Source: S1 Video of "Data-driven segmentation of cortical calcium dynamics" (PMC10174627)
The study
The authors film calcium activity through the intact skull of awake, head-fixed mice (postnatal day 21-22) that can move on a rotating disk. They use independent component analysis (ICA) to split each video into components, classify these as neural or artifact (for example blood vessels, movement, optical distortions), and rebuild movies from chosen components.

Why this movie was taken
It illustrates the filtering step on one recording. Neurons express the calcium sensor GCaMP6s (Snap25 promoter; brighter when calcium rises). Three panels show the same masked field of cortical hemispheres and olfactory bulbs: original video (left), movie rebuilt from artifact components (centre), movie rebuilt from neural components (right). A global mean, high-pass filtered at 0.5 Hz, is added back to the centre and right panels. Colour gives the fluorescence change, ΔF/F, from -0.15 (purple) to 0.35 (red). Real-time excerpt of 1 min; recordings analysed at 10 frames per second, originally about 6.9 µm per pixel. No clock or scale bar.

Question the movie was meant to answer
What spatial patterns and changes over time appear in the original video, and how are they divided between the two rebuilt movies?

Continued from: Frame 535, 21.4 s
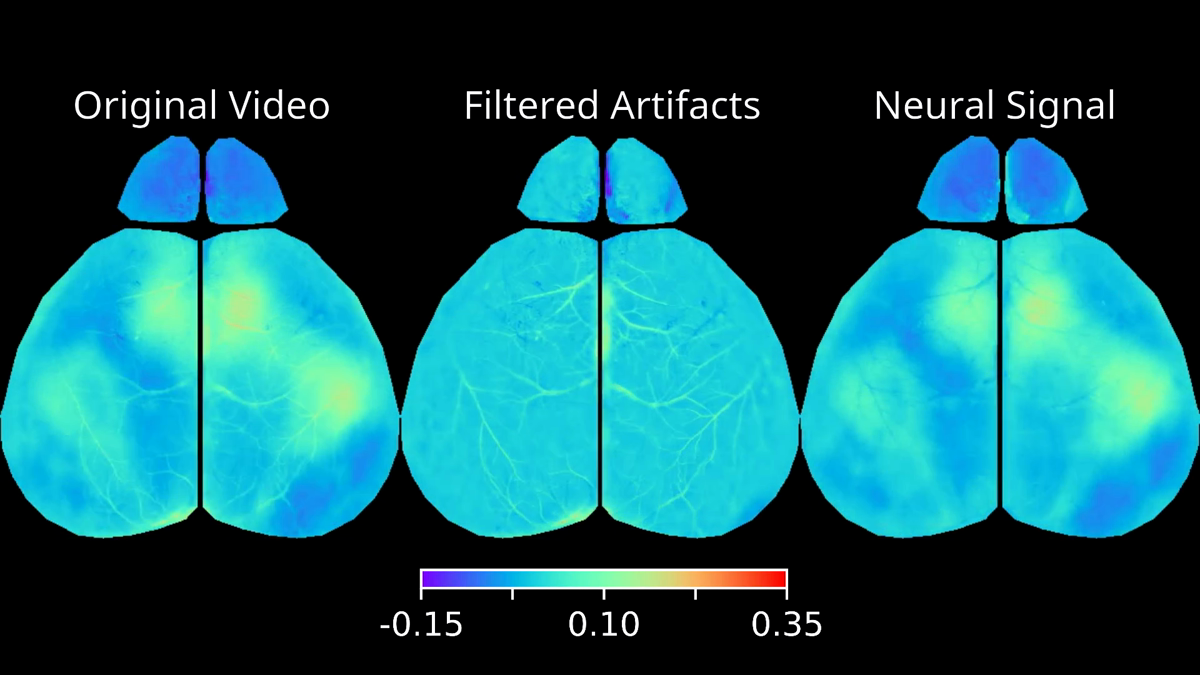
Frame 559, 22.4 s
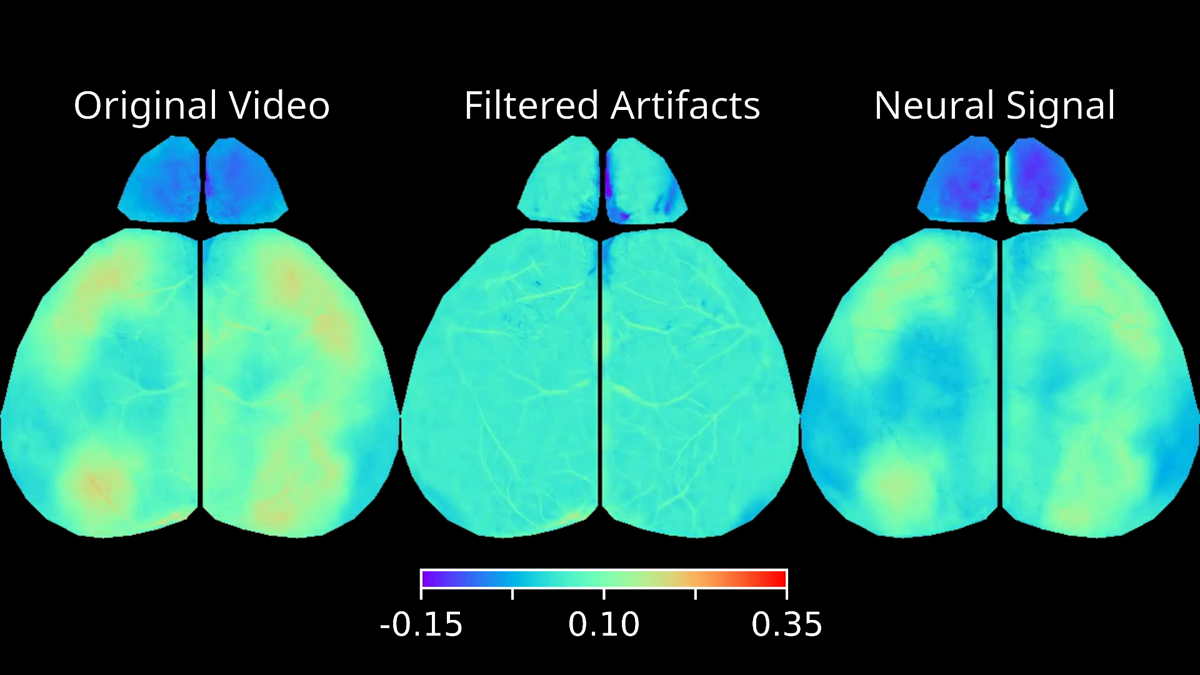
Cortical activity moves from frontomedial to central foci, then frontolateral and visual cortex are recruited together. The frontomedial foci, probably secondary motor, vanish by 21.7 s as small paired foci, probably limb or trunk sensorimotor, appear. These strengthen and spread sideways by 22.0 s, further in one hemisphere, while the visual areas stay low. By 22.2 s those lows have reversed and frontolateral cortex has risen on both sides; both strengthen by 22.4 s. Front and back opposed each other at 15.8 s but now rise together, so they are not fixed antagonists. Shared thalamic or arousal drive, or release from inhibition, could explain this. The visual response is a compact focus on one side and an elongated band on the other. Such a rise suits GCaMP6s; the frontomedial loss again seems too fast for its decay alone.

The neural rebuild keeps each step. Vessels again tend to carry opposite signs in the two rebuilds, and the crossing vessel does so only faintly, so the vessel signal is still being divided between components. The bulbs stay low, so recruitment remains cortical.

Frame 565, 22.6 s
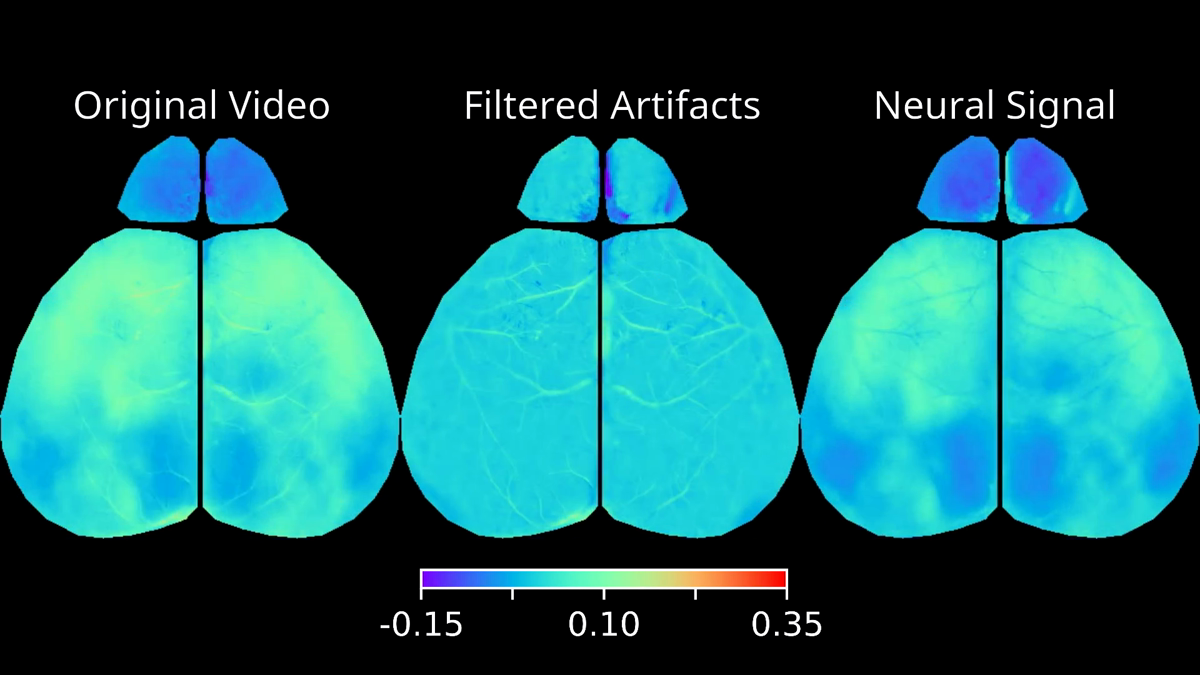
Frontolateral and visual cortex, recruited almost together, now separate in time. The probable visual areas weaken first while frontolateral cortex is still strengthening on both sides, and a paired low deepens in centromedial cortex, probably limb or trunk sensorimotor. By 22.6 s the frontolateral foci have given way to a weaker, broader elevation reaching toward the midline, and posterior cortex has fallen, lowest in paired posteromedial areas, probably retrosplenial and adjoining visual, and at the lateral margins. Their shared activation was therefore brief, and a single common drive would not explain its unequal ending. Centromedial cortex recovers in one hemisphere, but a low focus persists in the other, perhaps through unequal local input or inhibition. The abrupt posterior loss again seems fast for GCaMP6s decay alone.

The neural rebuild keeps this front-to-back split. Its frontal vessels darken across the raised cortex while the artifact counterparts brighten and posterior branches fade, the same opposite-sign division of vessel signal seen before. The even artifact dimming reflects the added global mean.

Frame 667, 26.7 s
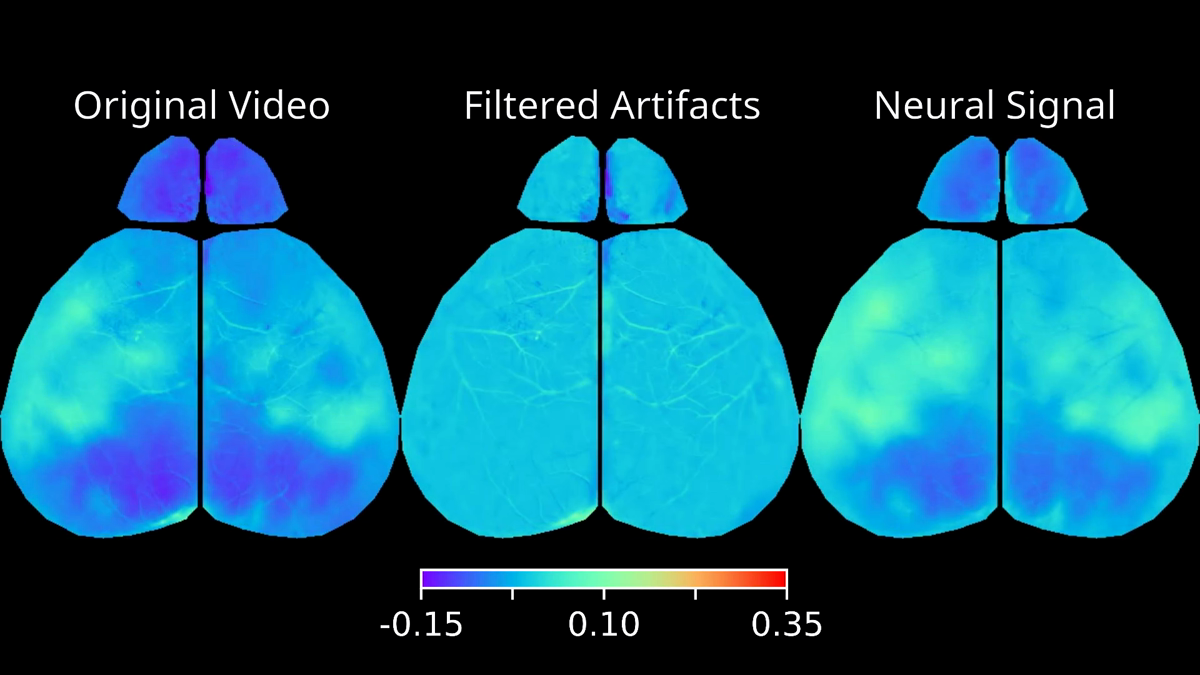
Cortical activity moves from frontomedial and lateral areas to posterior cortex, then shifts forward again. Frontolateral cortex is first recruited once more on both sides, to about 0.12 at 22.9 s, beside a posterior focus in one hemisphere, and collapses by 23.2 s as central cortex rises between paired lateral lows. By 24.0 s frontomedial (probably secondary motor) and lateral (probably somatosensory) foci are active on both sides, the pairing seen at 21.4 s, so this combination recurs. The frontomedial foci weaken first. By 25.3 s only posterior foci, probably visual, stand out, and at 26.0 s one hemisphere is widely low while the other holds a modest centromedial focus. Unequal local drive could explain this, though one-sided blood absorption could contribute. By 26.7 s probable visual and retrosplenial cortex has plunged on both sides, and lateral and central cortex has recovered, probably through changed thalamic or arousal drive.

The neural rebuild keeps the asymmetry and the posterior low. The crossing vessel is strong in the artifact rebuild while medial cortex is high and fades as it falls. In the original it swings at least as much as the cortex beside it, so blood or movement probably adds signal there. At 25.3 s the sinus margin brightens in both rebuilds, so separation there is incomplete or neighbouring visual cortex contributes.

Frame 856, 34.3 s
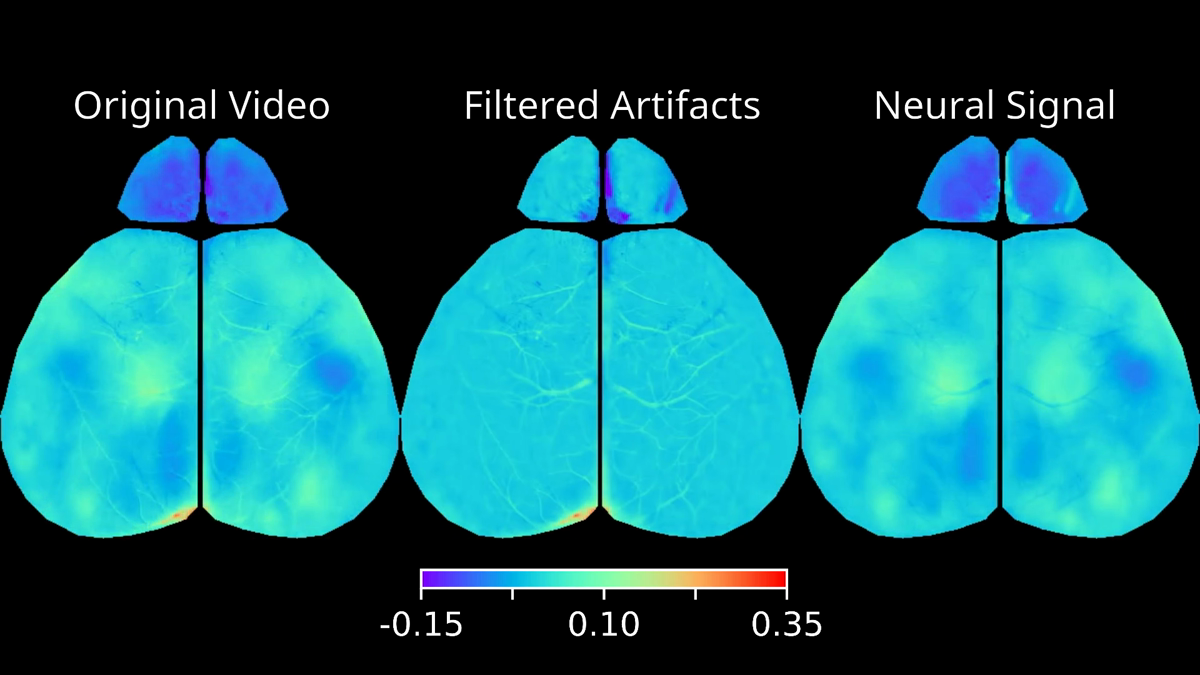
Cortical activity swings between back and front, reaches a sharp visual surge, then settles into small paired foci. By 28.0 s medial cortex has risen on both sides while frontolateral cortex is low; posterolateral cortex follows at 29.1 s, unevenly. From a posterior low at 30.5 s, the probable visual areas climb on both sides to about 0.27, with foci near 0.3, at 31.0 s, while a band of frontolateral cortex is low; within 0.4 s most of this is gone. A compact, symmetric response so brief suits synchronised firing, perhaps to a visual or arousal input, though its loss is fast for GCaMP6s. Weaker visual elevations follow near 31.6 and 31.9 s. By 33.0 s the balance has reversed, with frontolateral recruitment much stronger in one hemisphere and the posterior low deeper in the other. At 34.3 s paired centromedial foci, probably limb or trunk sensorimotor, adjoin compact lateral lows, probably in somatosensory cortex, and posteromedial lows. Shifting thalamic or arousal drive could set the front–back balance, while local inhibition could sharpen these neighbours.

The neural rebuild keeps the surge, the reversal and the paired foci. Vessels crossing the visual foci at 31.0 s are bright in the artifact rebuild and dark in the neural rebuild but stand out little in the original, so the components divide a shared signal. The sinus signal goes mainly to the artifact rebuild.

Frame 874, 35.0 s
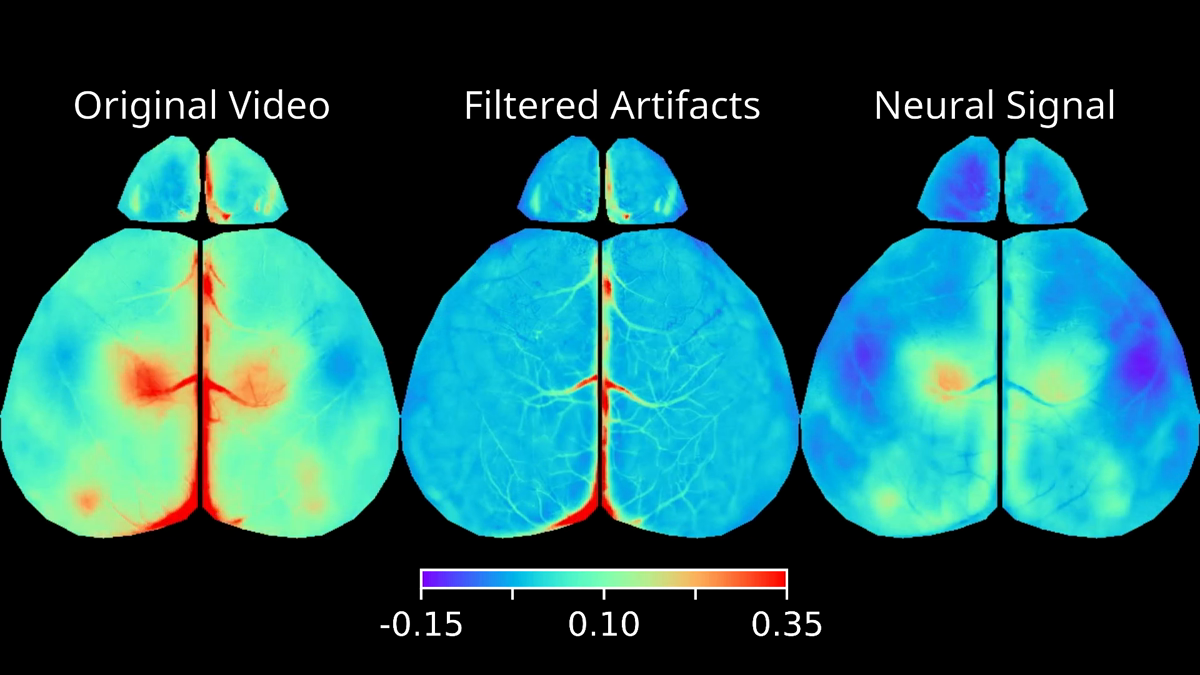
Paired centromedial cortex, probably limb or trunk sensorimotor, is recruited steadily, from about 0.10 to 0.30 in the stronger hemisphere and less in the other. The probable visual foci also strengthen, and the posteromedial lows fill in after 34.5 s. This gradual bilateral rise suits calcium accumulating during sustained firing, perhaps around a movement. Lateral cortex rises slightly in the original but falls in the neural rebuild, so that deepening probably reflects removal of the slow global rise, not new inhibition.

The sinus brightens from its posterior end at 34.6 s, then along the midline and into its tributaries by 34.9 s, much as during the surge at 4.5–5.1 s. The crossing vessel now outshines adjoining cortex in the original, so this is a signal of the vessel itself; reduced venous blood absorption or brain movement probably contributes. The artifact rebuild takes most of this surge, along with bright bulb margins, but a raised midline strip and a dark crossing vessel remain in the neural rebuild, so separation is again incomplete.

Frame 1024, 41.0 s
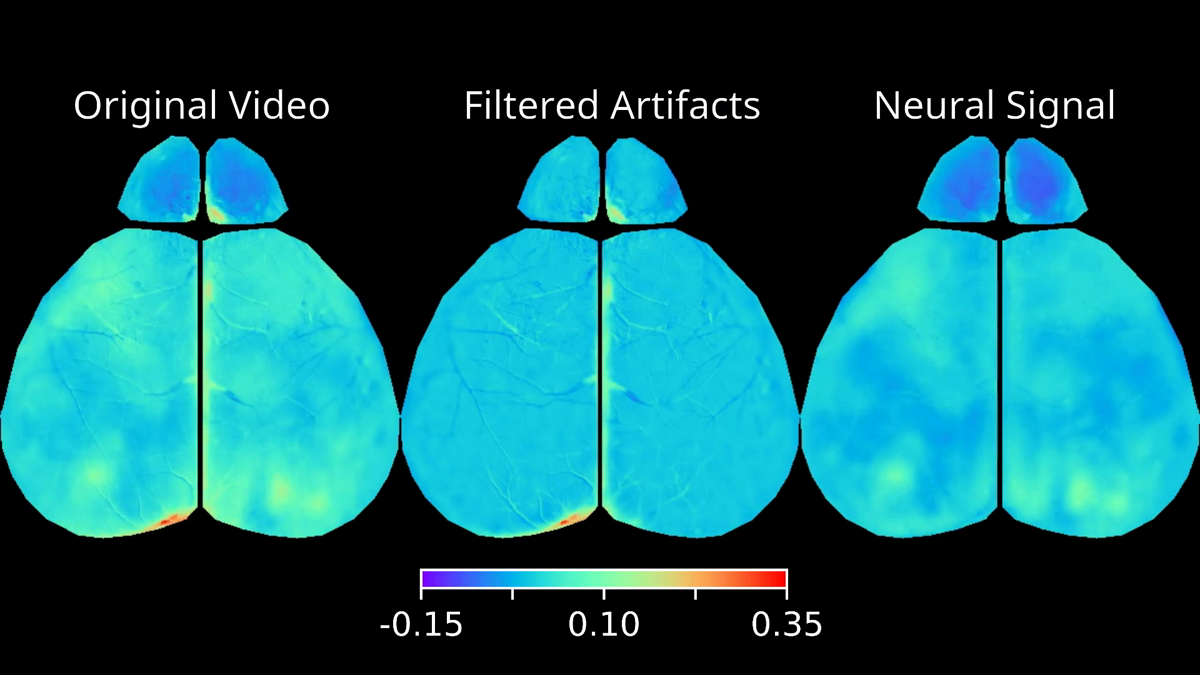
Cortex enters its strongest, broadest activation so far, then winds down over about four seconds. By 36.0 s nearly all of it is raised, with the probable limb/trunk and visual areas at about 0.30 or above on both sides; centromedial activity spreads by 37.0 s. The bulbs rise too, as they did in the surge near 5 s, but only to about 0.1–0.17; they dip to near baseline at 37.2–37.4 s while cortex is still strongly raised, then rise again by 37.9 s, so they do not simply share the cortical drive. Arousal or locomotion could still recruit much of the brain. In other mice, calcium-insensitive GFP brightened by only about 1% at locomotion onset under two-photon imaging (PMC12119086), so firing probably dominates this rise. Visual areas weaken first, centromedial foci persist at 38.0 s, and visual cortex is relatively prominent again at 38.9 s. Such staggered endings suggest area-specific firing within a shared state. By 41.0 s cortex is near baseline, with weak posterior foci.

The neural rebuild keeps the foci but neither rebuild keeps the slow global surge, so its lateral and bulb lows are relative. The artifact vessel tree largely fades by 38.0 s. By 39.4–41.0 s several lateral branches and the outer crossing vessel are dark instead, in the original as well, so the vessels change state with or after the surge; slow blood-volume change or a small brain shift is likely. The posterior sinus stays bright longer.

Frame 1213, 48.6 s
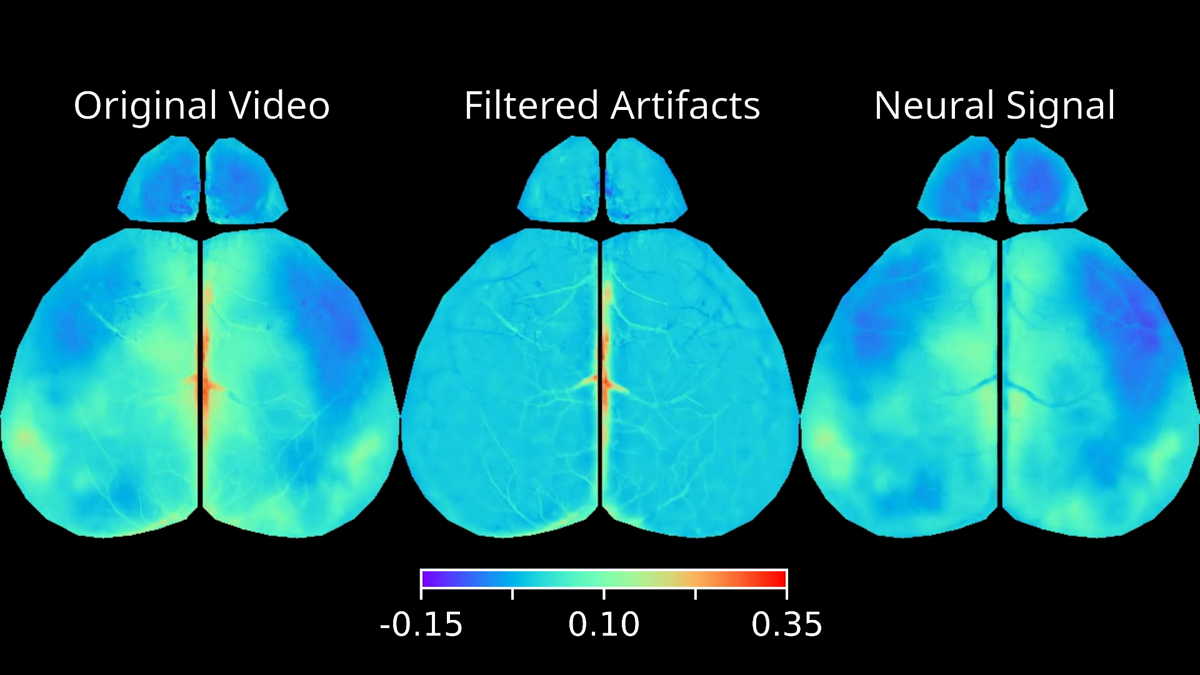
Cortex falls into a deep lull after the large activation, then recovers area by area. At 42.2 s the original is low almost everywhere, reaching about -0.15 in the probable visual areas; reduced firing is likely, though delayed blood-volume increase could add absorption. By 43.5 s the frontomedial and lateral (probably somatosensory) pairing recurs while visual cortex stays low. Visual cortex is then recruited on both sides, to about 0.10 at 44.6 s, before centromedial lows appear at 44.8 s, wider in one hemisphere. Probable retrosplenial cortex rises on both sides at 46.0 s, giving way to a one-sided lateral focus at 47.3 s. By 48.6 s medial cortex and paired far-lateral foci, perhaps auditory, are raised while frontolateral cortex is low. Shifting thalamic or arousal drive could select these networks in turn.

The neural rebuild keeps these patterns. A lasting midline change follows the activation: the sinus strip now sits about 0.10 higher than at 12–33 s, the posterior sinus end is lower, and the crossing vessel has a bright medial stub beside a dark outer part. This holds in the original and artifact rebuild whether medial cortex is high or low, so it is not neural; altered venous blood or a small shift of the brain beneath the skull is likely. On top of it, the strip brightens whenever medial cortex rises, so the artifact rebuild may also hold scattered neural fluorescence there.

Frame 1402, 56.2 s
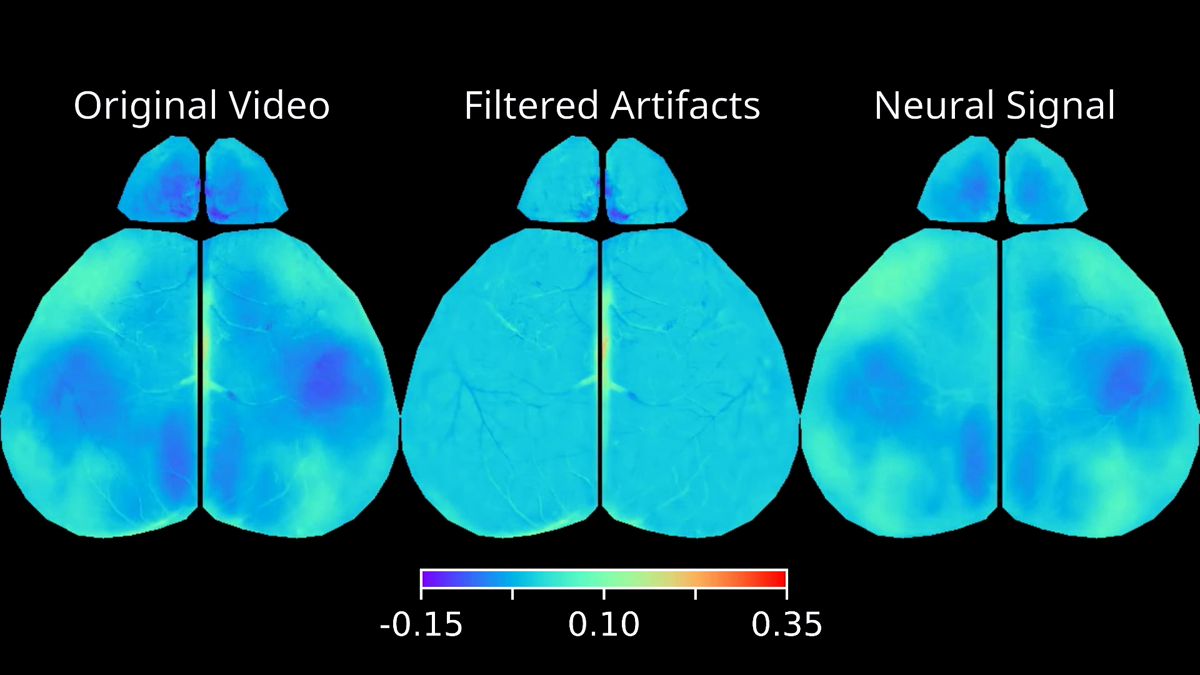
Cortical activity keeps moving between networks after a short global dip. At 49.9 s most cortex is low, deepest centrally; by 50.2 s frontolateral cortex has risen to about 0.13 on both sides, and it stays raised, more weakly, at 51.1 s while centromedial and probable visual areas are low. The bulbs brighten in small patches near 51 s, perhaps odour-driven or sniffing-related. Probable retrosplenial cortex rises by 52.3 s and is low again at 53.5 s, as posterolateral cortex becomes active and frontal cortex falls. Visual activity is strongly one-sided at 54.9 s, with deep bulb lows; frontal cortex is recruited on both sides by 55.2 s. By 56.2 s lateral, probably somatosensory, and retrosplenial cortex are low in pairs, with modest far-frontal and posterior elevation. Changing thalamic or arousal drive could order these states, with local input explaining the asymmetry.

The neural rebuild keeps these patterns. The raised midline strip and the bright stub of the crossing vessel persist throughout, so that change is not tied to any one cortical state. The artifact vessel tree is bright at 52.3 s but dark laterally by 56.2 s. In the original, some lateral branches also turn from brighter to slightly darker than the cortex around them, so the vessels themselves change; dilation, oxygenation change or movement probably contributes.

